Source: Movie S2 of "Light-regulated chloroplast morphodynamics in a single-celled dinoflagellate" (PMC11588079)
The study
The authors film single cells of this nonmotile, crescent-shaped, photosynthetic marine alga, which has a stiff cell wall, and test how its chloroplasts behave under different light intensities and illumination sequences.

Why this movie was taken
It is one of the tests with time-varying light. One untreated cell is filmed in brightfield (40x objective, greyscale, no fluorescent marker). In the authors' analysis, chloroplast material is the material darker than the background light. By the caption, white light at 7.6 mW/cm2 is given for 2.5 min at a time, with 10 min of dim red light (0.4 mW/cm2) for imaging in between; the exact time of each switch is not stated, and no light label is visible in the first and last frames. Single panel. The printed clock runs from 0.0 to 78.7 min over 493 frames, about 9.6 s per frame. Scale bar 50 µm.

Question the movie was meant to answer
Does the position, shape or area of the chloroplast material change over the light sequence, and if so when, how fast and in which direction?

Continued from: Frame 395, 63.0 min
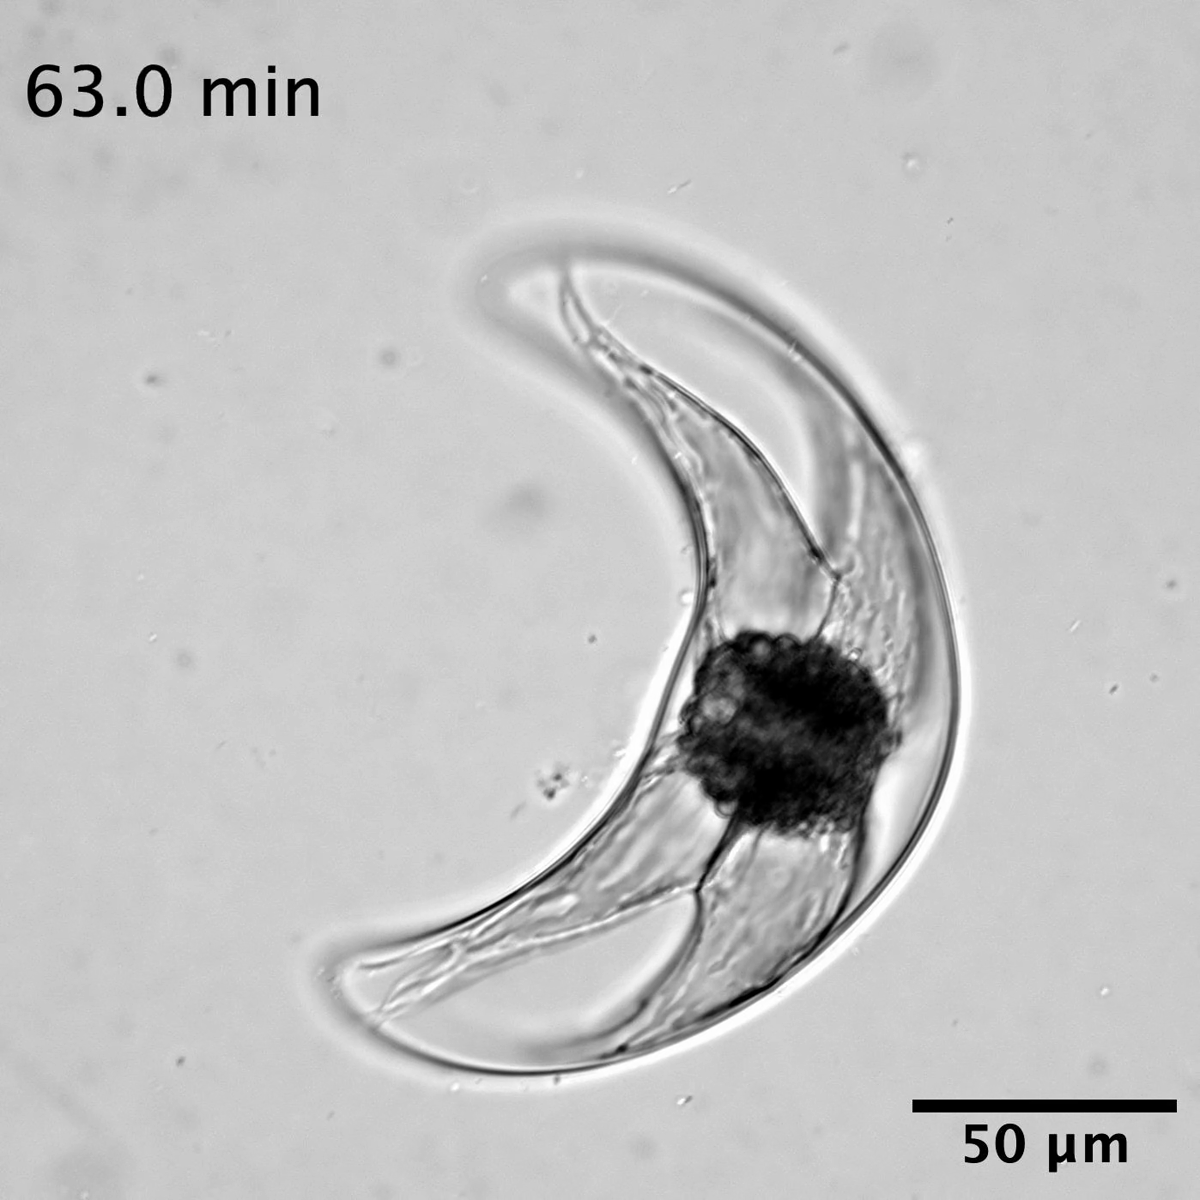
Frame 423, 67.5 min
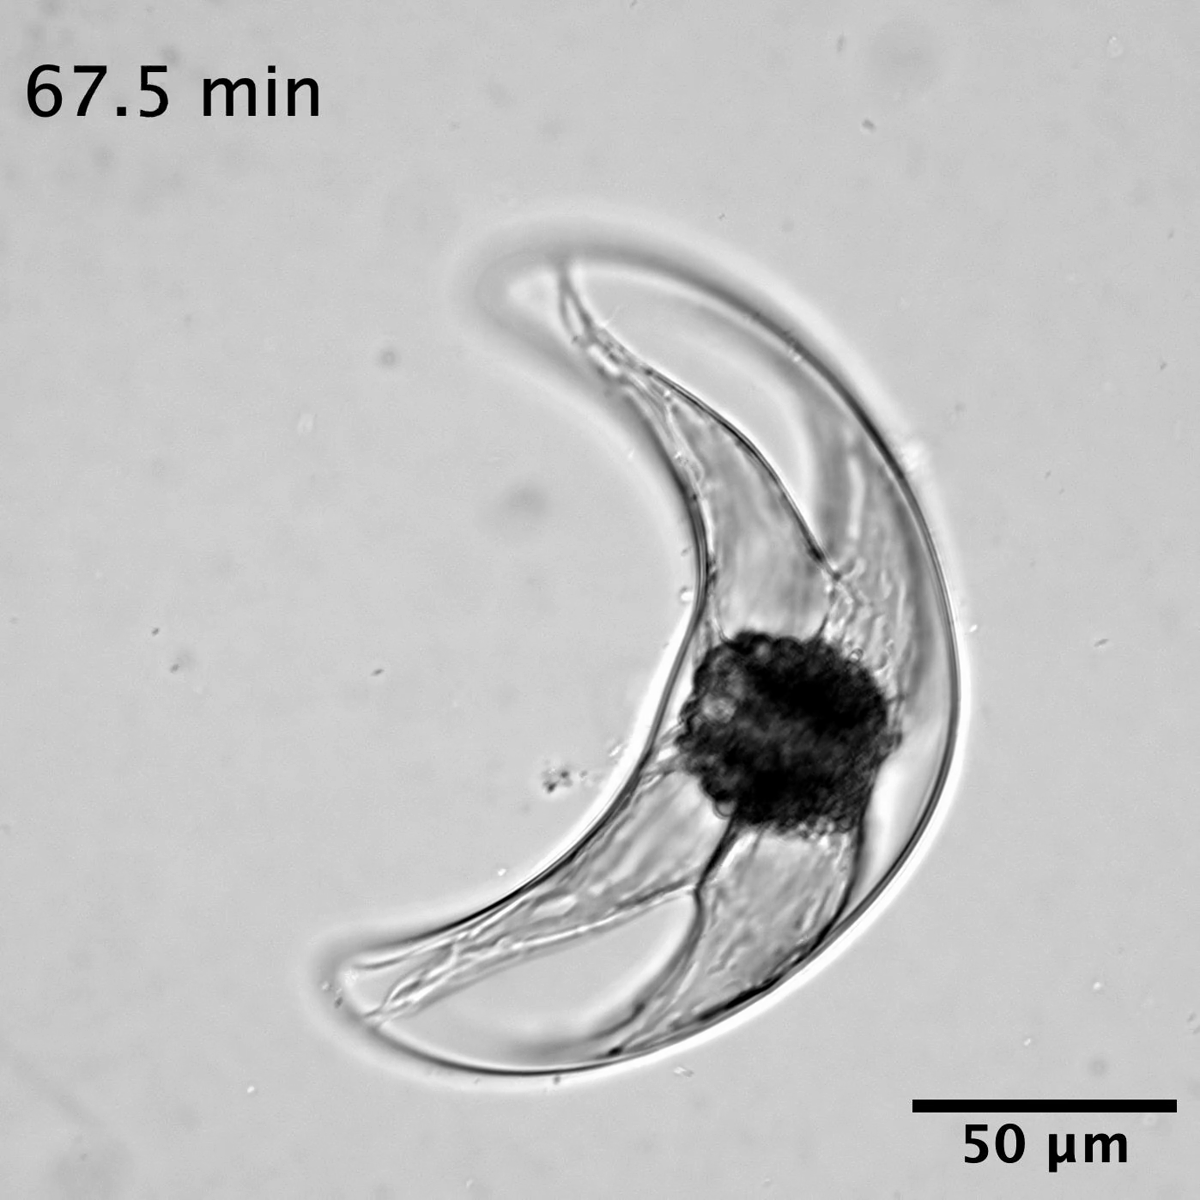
The cell keeps extending chloroplast-bearing strands into its lower tip, now about 32 minutes after the third exposure. The tip darkens further, by about a fifth relative to the zone beside the central mass, and its strands thicken into loops that reach the end wall, while the middle of both arms changes little. The network is thus now slightly more spread in the lower arm than when filming began, although the sharper focus there may contribute. Without white light nothing reverses the spread.

Between the upper vacuole's base and the mass, the single thin strand seen at 63.0 min is still recognisable near 65 min, but by 67.5 min its upper part is bordered by small loops and granules where it meets the vacuole. Cytoplasm has probably flowed back into this junction, or fine strands there have branched, so local filling and draining goes on alongside the overall spreading. The strand to the lower vacuole stays narrow and its corner pointed. The mass keeps its width of about 40 µm and its marginal lobes.

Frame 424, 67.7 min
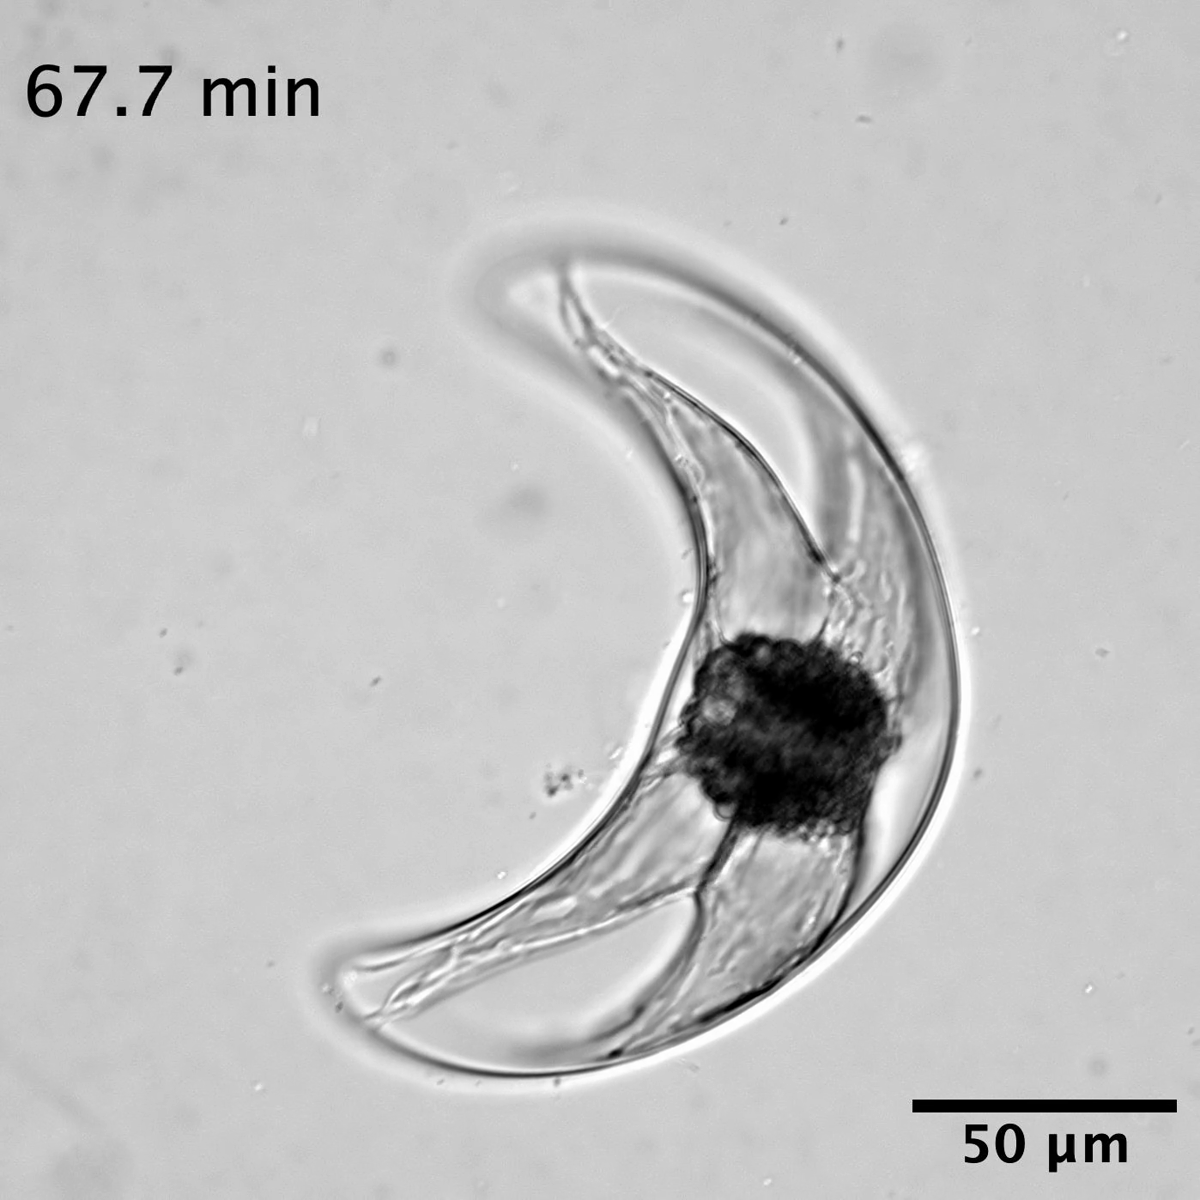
The cell shows no visible chloroplast movement over this ten-second step, still with no light label. The central mass holds its width of about 40 µm and its individual landmarks, including the paler round lobes facing the concave wall and the small clear lobe beside the strand to the lower vacuole, and the strands extended into both arms keep their course. The mass, walls and debris shift together by about 0.4 µm, which is movement of the whole field.

The small loops and granules at the base of the upper vacuole remain, so the irregular junction noted at 67.5 min lasts longer than momentary flicker. The strand to the lower vacuole stays narrow and the vacuole corner stays pointed, in keeping with steady tension along a durable track. Only the fine texture of the cytoplasm in the lower arm shifts, which is ordinary small-scale traffic. No contraction has begun, but this step is too short to show the slow spreading.

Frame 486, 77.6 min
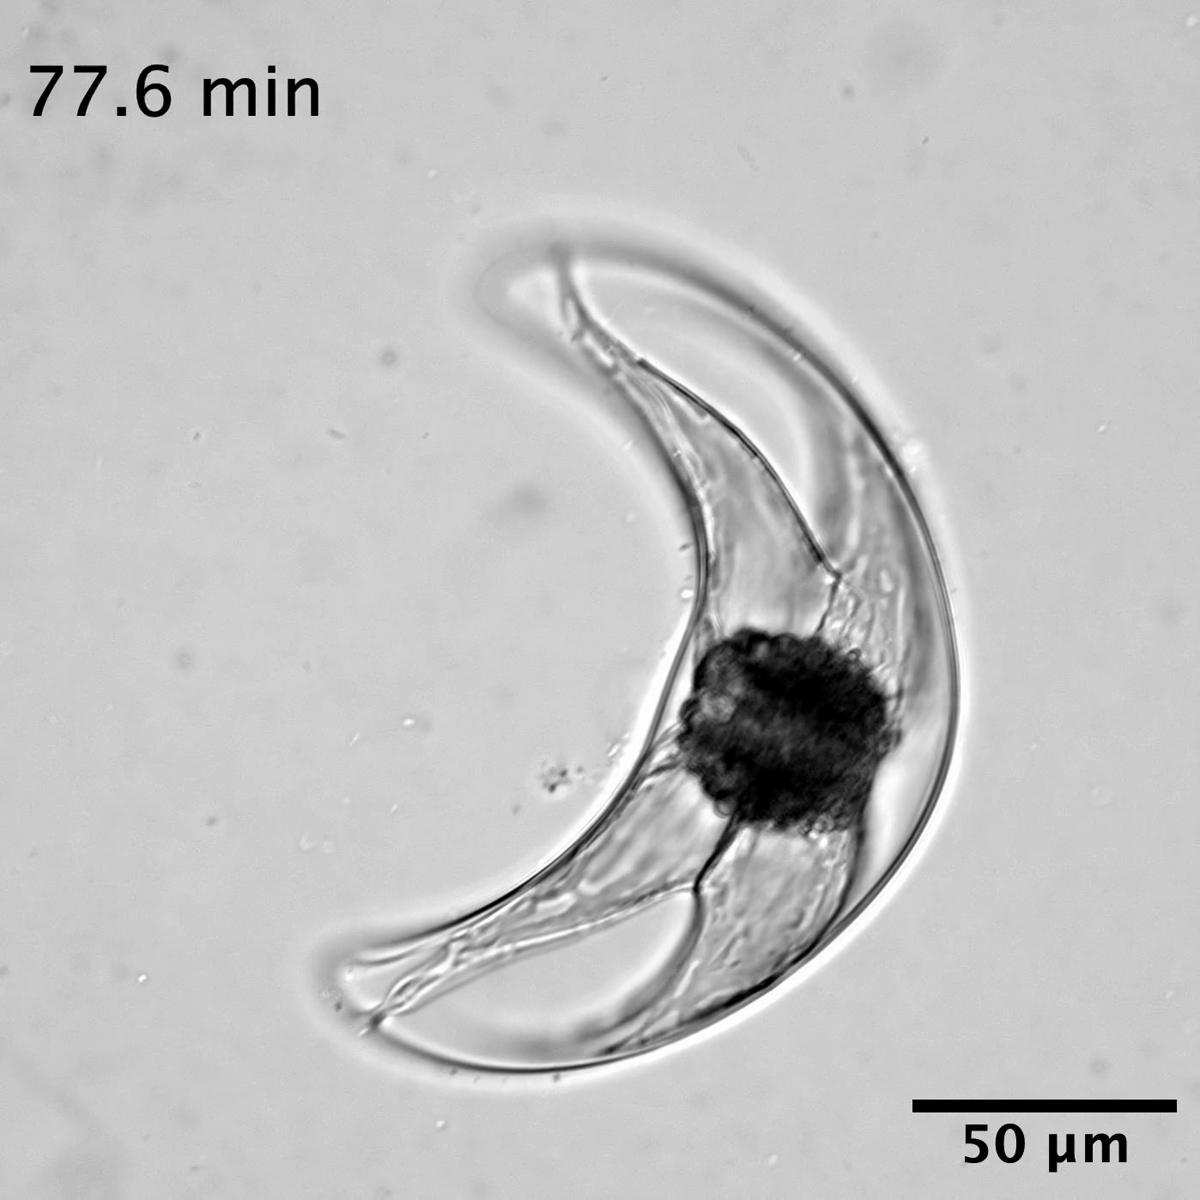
The cell brings its slow spreading close to completion, about 42 minutes after the third exposure. The lower tip gains more chloroplast-bearing strands until about 72 min and then levels off, with knotted loops ending on the tip wall; the upper arm has been steady for longer. The material in the arms now lies, on average, about 2 µm farther out in the lower arm than before the first pulse and slightly farther out in the upper, so dim red light has more than undone the three contractions. The extra spread may reflect the long period without strong light or the daily rhythm, and slow focus drift may exaggerate it at the tips.

Strands beside the central mass thin out again. Between the upper vacuole's base and the mass, the loops at the junction give way to a thin, angular strand, with beaded cytoplasm remaining on its convex side, so this junction fills and drains through ordinary streaming. The strand to the lower vacuole becomes darker and straighter and meets the same pointed corner, a track that stays under tension. The mass remains about 40 µm wide, with minor repacking along its lower margin.

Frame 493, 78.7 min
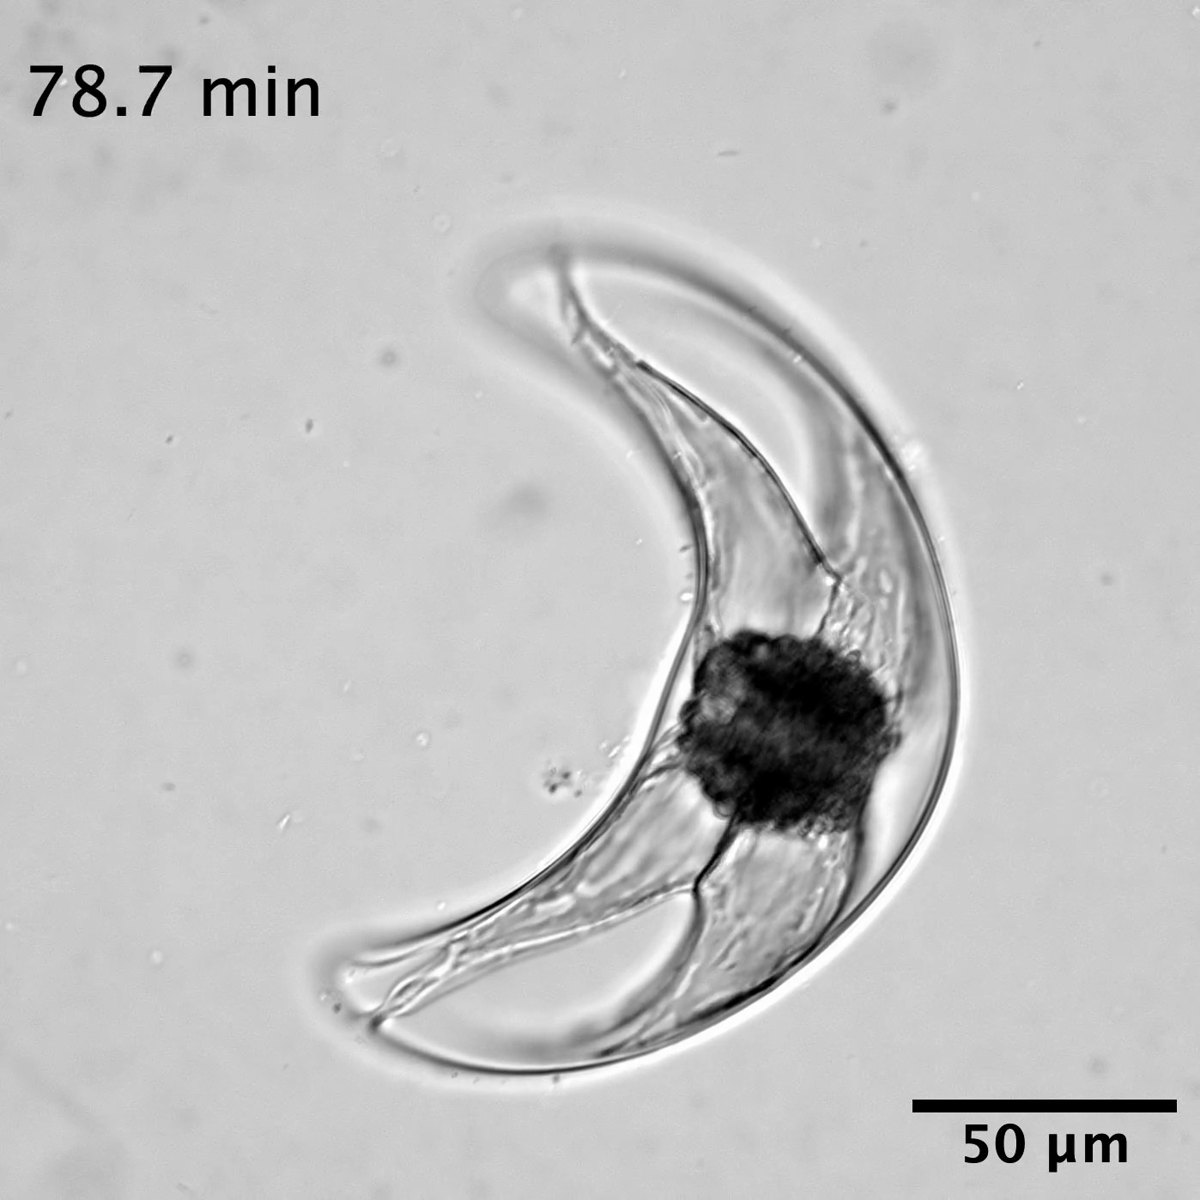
The cell ends the movie with its chloroplast network extended again, from a dense centre about 40 µm across to strands that reach into both arms. Over this last minute, with no light label, the mass keeps its paler lobes facing the concave wall, and the narrow strand still meets the lower vacuole at the same pointed corner. Only fine beads and streaks shift, mainly toward the lower tip and below the mass, so small-scale traffic continues in a network that is no longer clearly spreading.

Across the movie, each of three white-light exposures made the cell draw chloroplast material inward from the arms, starting after about 30–50 s and continuing while the light lasted; each time the material crept back in dim red light. Ten minutes was not quite enough for full recovery, but in the 43 minutes after the third pulse the network regained and slightly passed its starting extent. The pulses of about two minutes were too short to empty the arms, and a single cell cannot separate the effects of dose, daily rhythm and earlier pulses.

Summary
This walled, photosynthetic cell cannot swim or change shape, so it adjusts light capture by moving chloroplast material inside. It starts with a dense central mass about 40 µm across and chloroplast-bearing strands running along both arms, and holds this steady in dim red light to 9.6 min.

Three white-light exposures, each about two minutes, begin at about 9.8, 21.6 and 33.4 min. Each time, after 30–50 s, the arms pale from the outside inward and the strands bunch into thick bars between pale gaps, while the rim of the central mass darkens by about 20%. Chloroplast material is thus drawn toward the centre. When red light returns, the pull stops, little changes for about a minute, and the material then creeps outward. Ten minutes restores most of the spread but not all. After the third pulse no more white light comes: the upper arm regains its starting balance by about 52 min, the lower tip by about 59 min, and the network ends slightly more extended than it began.

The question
Yes, the distribution of chloroplast material changes with each pulse, although the central mass stays in place. Direction: inward in white light, outward in dim red. Size: 30–50 µm from the mass the arms lose about 35% of their absorbance in the first pulse and about 45% in the second and third; the average position of arm material shifts 2–3 µm, and the dark outline of the mass grows 5–6% in white light, then shrinks by a similar amount. Speed: up to about 2 µm per minute inward, 0.2–0.3 µm per minute outward. Equal intervals of red light alone show no comparable loss.

In another cell of the study, 15 min of the same white light emptied the arms, so these pulses stop a contraction in its early phase. Grey levels are rescaled and partly saturated, and red and white images differ in contrast, so values hold best within one lighting period. Slow focus drift makes the final overshoot at the tips less certain.

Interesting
First, retraction is about ten times faster than re-extension. In sister movies chlorophyll autofluorescence fills the same strands, so I am confident that chloroplast moves, but not of the motor. An active pull, with slower regrowth along the tracks, would fit; labelled actin and microtubules with inhibitors would test it.

Second, the cell sums light over time. Pulses come before recovery is complete, so the starting spread falls stepwise over three pulses, and the second and third responses start slightly sooner and go deeper. This could be priming or simply a shorter path. I am moderately sure of the pattern; varying the dark interval in many cells would separate these.

Third, the order is spatial: the outer arms empty before the zone nearer the mass, and the lower tip refills last. The mass acts as a collecting point that would let chloroplasts shade one another. Meanwhile the upper vacuole's base shifts several micrometres toward the mass and convex side and the lower corner sharpens, suggesting tension along tracks. Laser-cutting a strand and watching for recoil would test it.

